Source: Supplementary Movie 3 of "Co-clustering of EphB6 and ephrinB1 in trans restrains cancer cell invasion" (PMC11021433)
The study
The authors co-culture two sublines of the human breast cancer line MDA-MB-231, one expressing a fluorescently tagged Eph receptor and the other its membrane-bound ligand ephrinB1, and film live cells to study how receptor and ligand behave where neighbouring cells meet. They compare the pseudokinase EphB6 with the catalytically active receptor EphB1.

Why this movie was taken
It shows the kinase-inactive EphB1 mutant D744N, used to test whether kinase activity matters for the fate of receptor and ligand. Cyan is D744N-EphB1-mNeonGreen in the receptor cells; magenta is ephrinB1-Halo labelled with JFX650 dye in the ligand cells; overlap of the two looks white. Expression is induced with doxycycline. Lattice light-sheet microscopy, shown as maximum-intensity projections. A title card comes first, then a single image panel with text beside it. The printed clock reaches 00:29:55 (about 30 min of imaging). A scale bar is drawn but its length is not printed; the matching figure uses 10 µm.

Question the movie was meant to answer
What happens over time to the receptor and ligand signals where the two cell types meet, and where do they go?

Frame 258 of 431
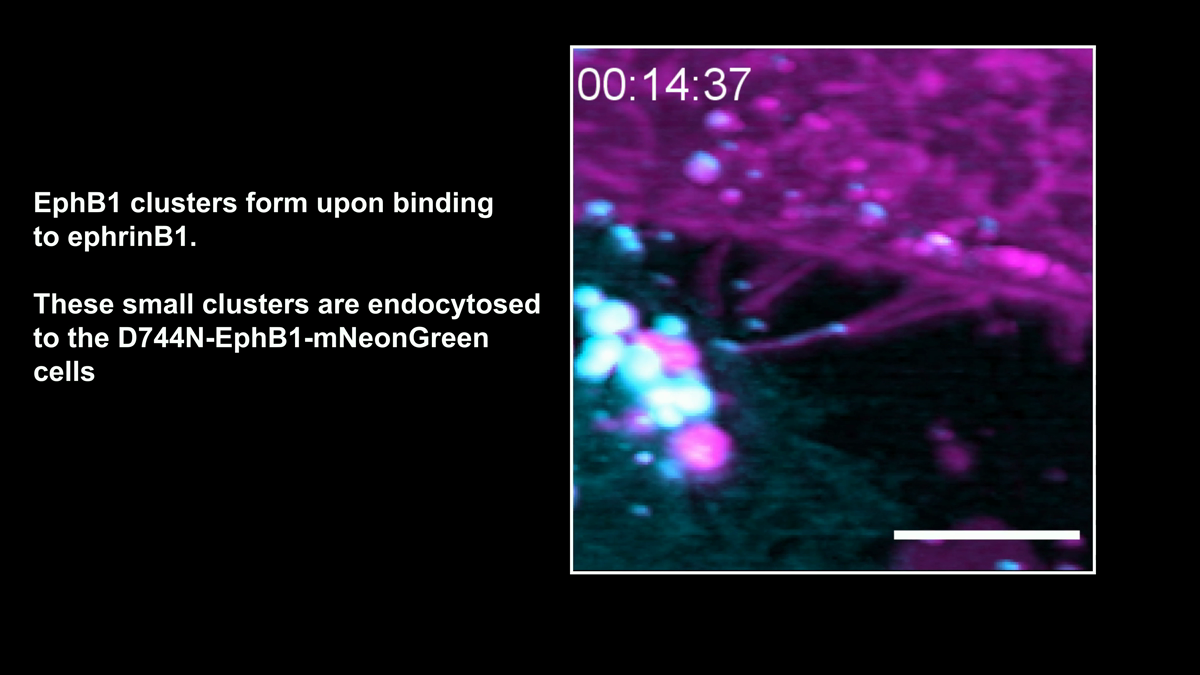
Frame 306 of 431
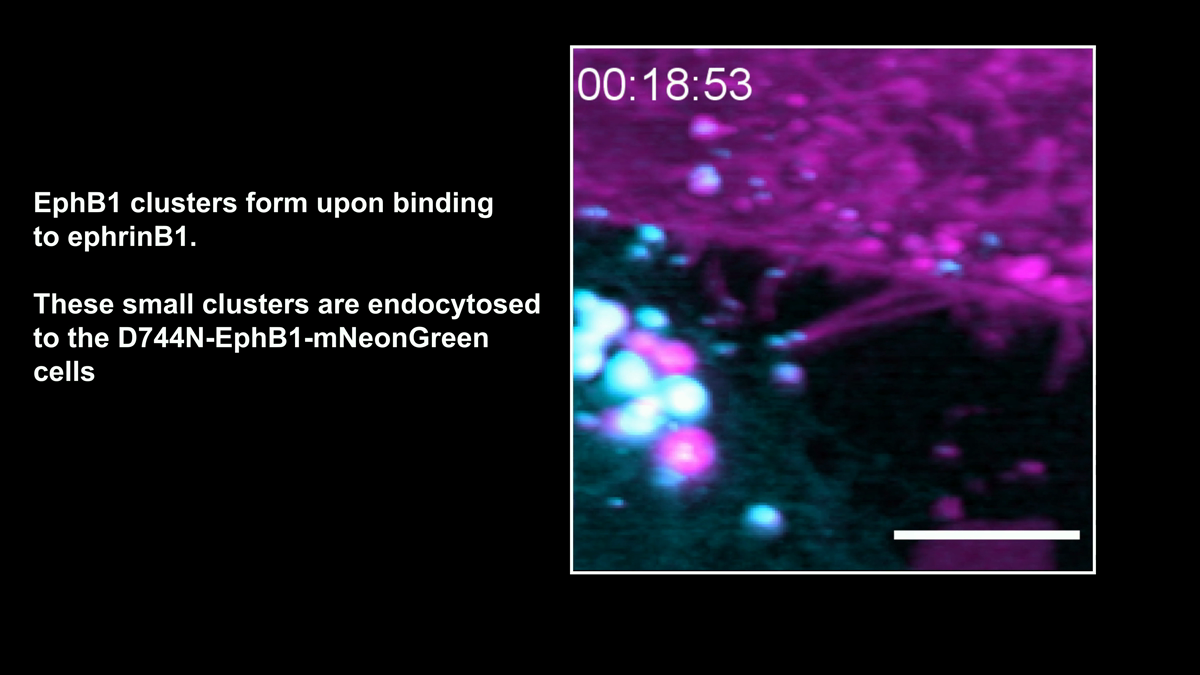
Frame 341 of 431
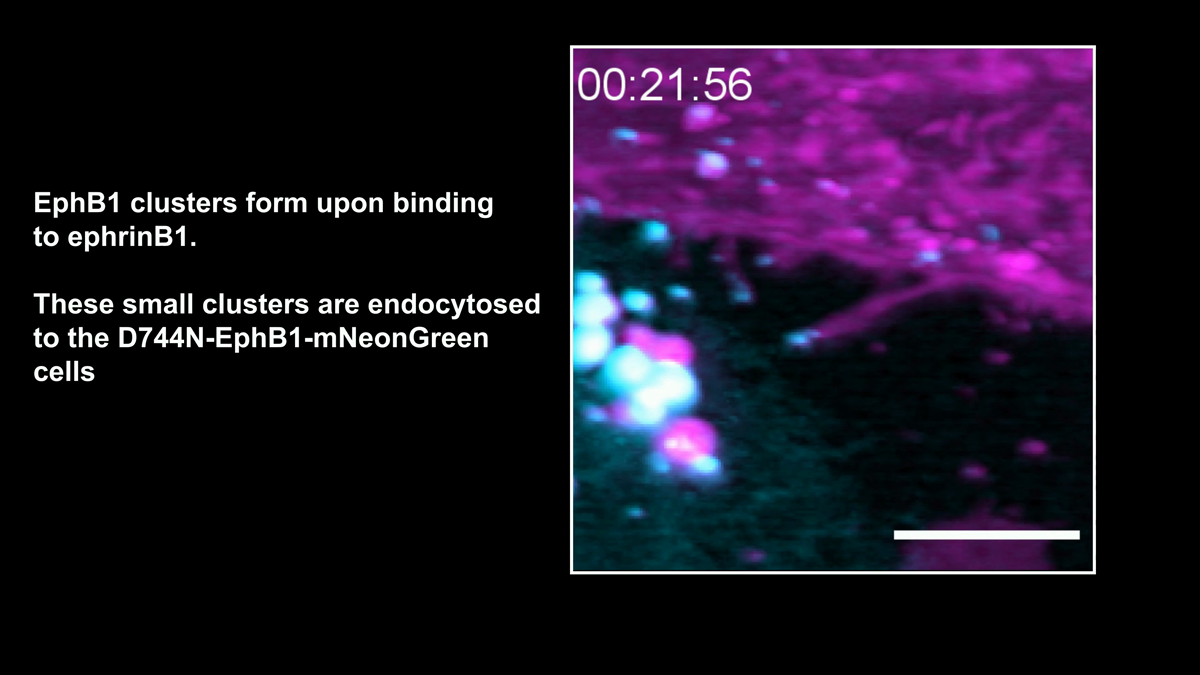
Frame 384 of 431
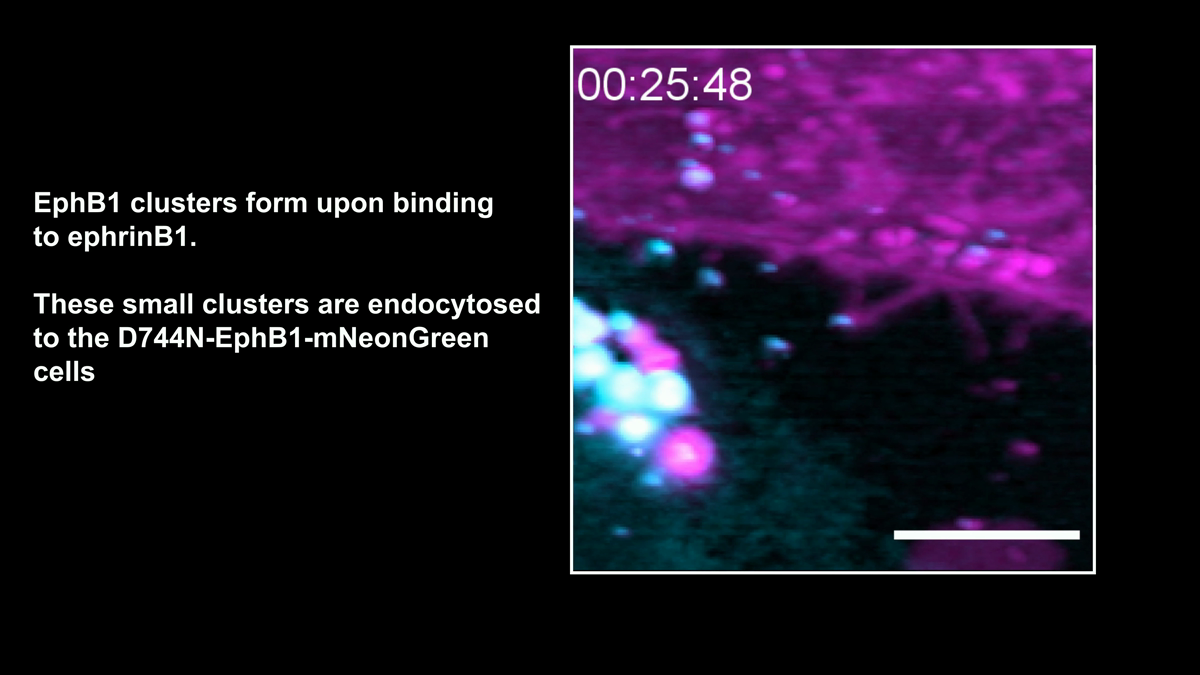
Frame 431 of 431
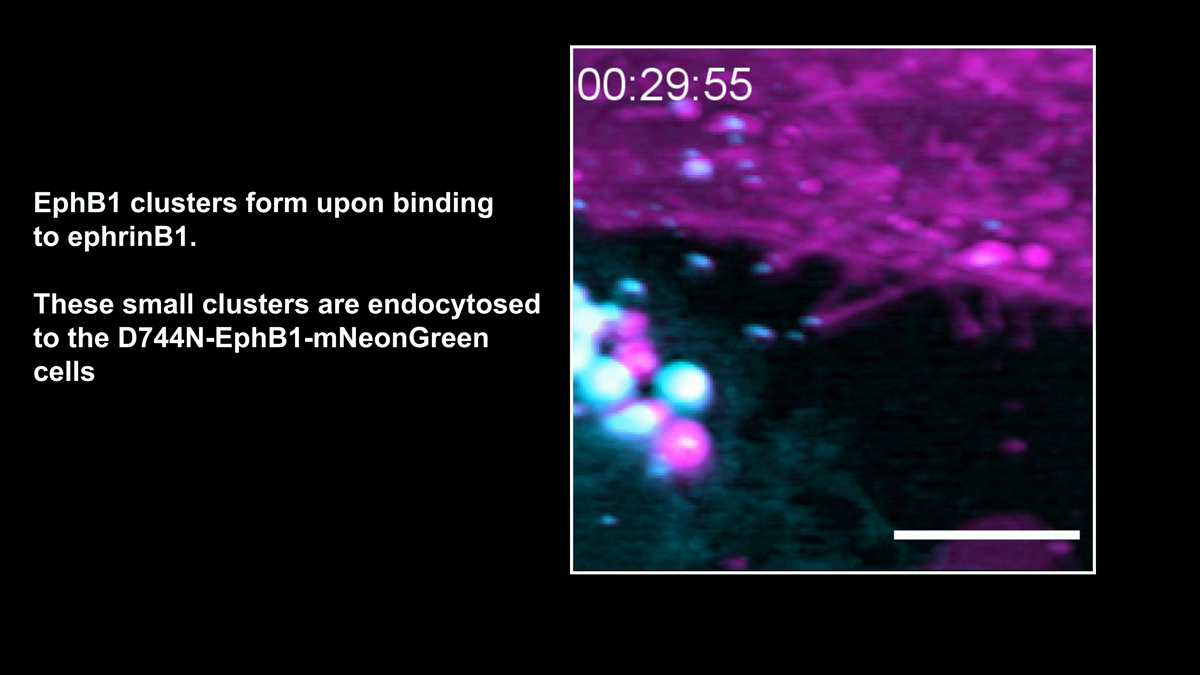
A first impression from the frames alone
One fibre goes from nearly receptor-free to coated, compacted and lost, leaving its cluster behind. In frames: this fibre is mainly ephrinB1-positive through much of the first half. Receptor spots become visible on it from about frame 295, a receptor streak runs along its shaft at frame 332, receptor is concentrated at its tip by frame 341, the shaft is hooked at 345 and faded by 357, and a separate double-labelled cluster remains from 369. Inference: a single fibre appears to pass through recruitment, compaction and separation within a few minutes without EphB1 kinase activity. Notes 12 and 13 mention parts of this but do not join them into one sequence. It may be the cleanest filmed route to a released complex, although endocytosis does not follow.

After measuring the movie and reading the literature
Receptor gathers on a retracting fibre's tip
On one thin extension of the ligand cell, a streak of kinase-dead receptor shrinks to a bright speck at the tip, the extension shortens with the speck still attached for about five minutes, and then its shaft is no longer clearly visible while the double-labelled speck stays put.

Two checks came out against parts of the story. The summed receptor signal is not constant while the coat shrinks: with one fixed mask it rises about 35-60%. And after the apparent break the path from speck to cell still carries slightly more ligand signal than sham paths (13, then 9.5, against 2.4 and 1.0). Depth, membrane composition and later fate cannot be tested in this projected video.

What is seen, on one fibre in one movie, is this. A thin ephrinB1-cell extension near the kinase-dead EphB1 cell already carries faint receptor spots by frames 271-283. At 329-335 the receptor forms a streak about 2 um long, and by 345 a spot about 0.9 um long at the tip. Peak brightness triples. Gathering is visible; added receptor is not excluded.

The first reader placed the separation too early. The faded shaft at 357 and separate cluster at 369 are not confirmed: the connecting path holds 37 against 0.6 for sham paths at 348-372, and 45 against 2.3 at 389-399. It falls at 402-405. A second cluster in the movie shows the test detects a release, going from 54-77 to 0-2, with 7-17 while the gap was still small. The small residue here can therefore be blur, or a faint tether. The 'hook' at 345 is mainly a neighbour passing.

Between 354 and 384 the fibre shortens by roughly 1.3 um with the speck attached, though another distance measure is not steady. From 402 the speck barely moves relative to the other released cluster and keeps both colours to the end, about 2.4 minutes. Both tags are on cytoplasmic ends, which fits a piece of membrane from each cell better than protease shedding. That mechanism is inferred.

Kinase activity was not tested by this fibre. Active EphB1 shows one streak-to-spot release in Movie 2, but that cluster leaves. The sampled EphB6 frames show coats that persist. The stationary remnant repeats in none of three other movies; a second fibre in the same movie also leaves one.

The paper reports tip clusters and uptake for D744N, and Fig. 2b shows this fibre unmarked before its release. Gong et al. filmed ephrinB1 clusters pinched off and internalized. What is left is an order of events from one fibre: gather, shorten while attached, apparently separate, and remain outside. It is a modest lead.

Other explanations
1. Still joined by a dim shaft. FOR: path 13 then 9.5, above sham 2.4 and 1.0; edge distance hardly changes as the shaft disappears. AGAINST: the clearly releasing cluster gave 7-17 at a similar gap. About 25%.
2. Ectodomain shedding by a metalloprotease. FOR: known for ephrin-A5. AGAINST: it would leave the cytoplasmic Halo in the ligand cell, yet the speck keeps ligand signal; shedding is greatly reduced with kinase-inactive EphA3. Not tested here. About 5%.
3. Two fibres confused. FOR: neighbour within 26 px at 345. AGAINST: both followed at about 8 s spacing and separate again. About 5%.
4. Passing receptor-cell vesicle. FOR: summed receptor rises. AGAINST: streak changes into spot on the fibre. About 5%.
Within any of these, new recruitment during compaction (a rise of about 35-60%) is open.
Bleaching does not explain it: speck signal does not fall. Saturation excluded in the video values.

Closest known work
NEAREST: PMC6781437 (Gong et al. 2019, opened passages): live ephrinB1 clusters form on EphB2 cells, are pinched off and internalized; membrane patches and full-length complexes transfer. Same: cluster, then scission. Differs: EphB2, taken up.
PMC11021433 (source, opened): same cells, tip clusters and uptake, D744N included.
PMC5550979 (opened passages): kinase-inactive EphB2 cells and ephrinB1 cells repel strongly; fibres in gaps. No clusters followed.
PMC2753297 (opened passages): ADAM10 shedding of ephrin-A5 reduced with kinase-inactive EphA3.
PMC5836524 (opened passages): clathrin/Eps15R trans-endocytosis of EphB2-ephrinB1.
PMC11473597, PMC5674152 (openings only, not opened): migrasomes left when retraction fibres break.
LEFT AS NEW: in 1 fibre, the order gather, shorten while attached, then apparent separation with the speck still outside about 2.4 min later.

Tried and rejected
'Constant summed receptor during compaction' (my earlier claim) withdrawn: fixed-mask repeat shows a rise of 35-60%. Whole-fibre mask of a check rejected as the neighbour entered it. A check tracking of the second cluster drifted and was re-seeded. Boosted green did not settle whether a dim receptor-cell sheet lies under the cluster. Cannot be run on this file: depth, membrane marker, protease inhibitor, later fate. Searches listed no paper with this sequence.

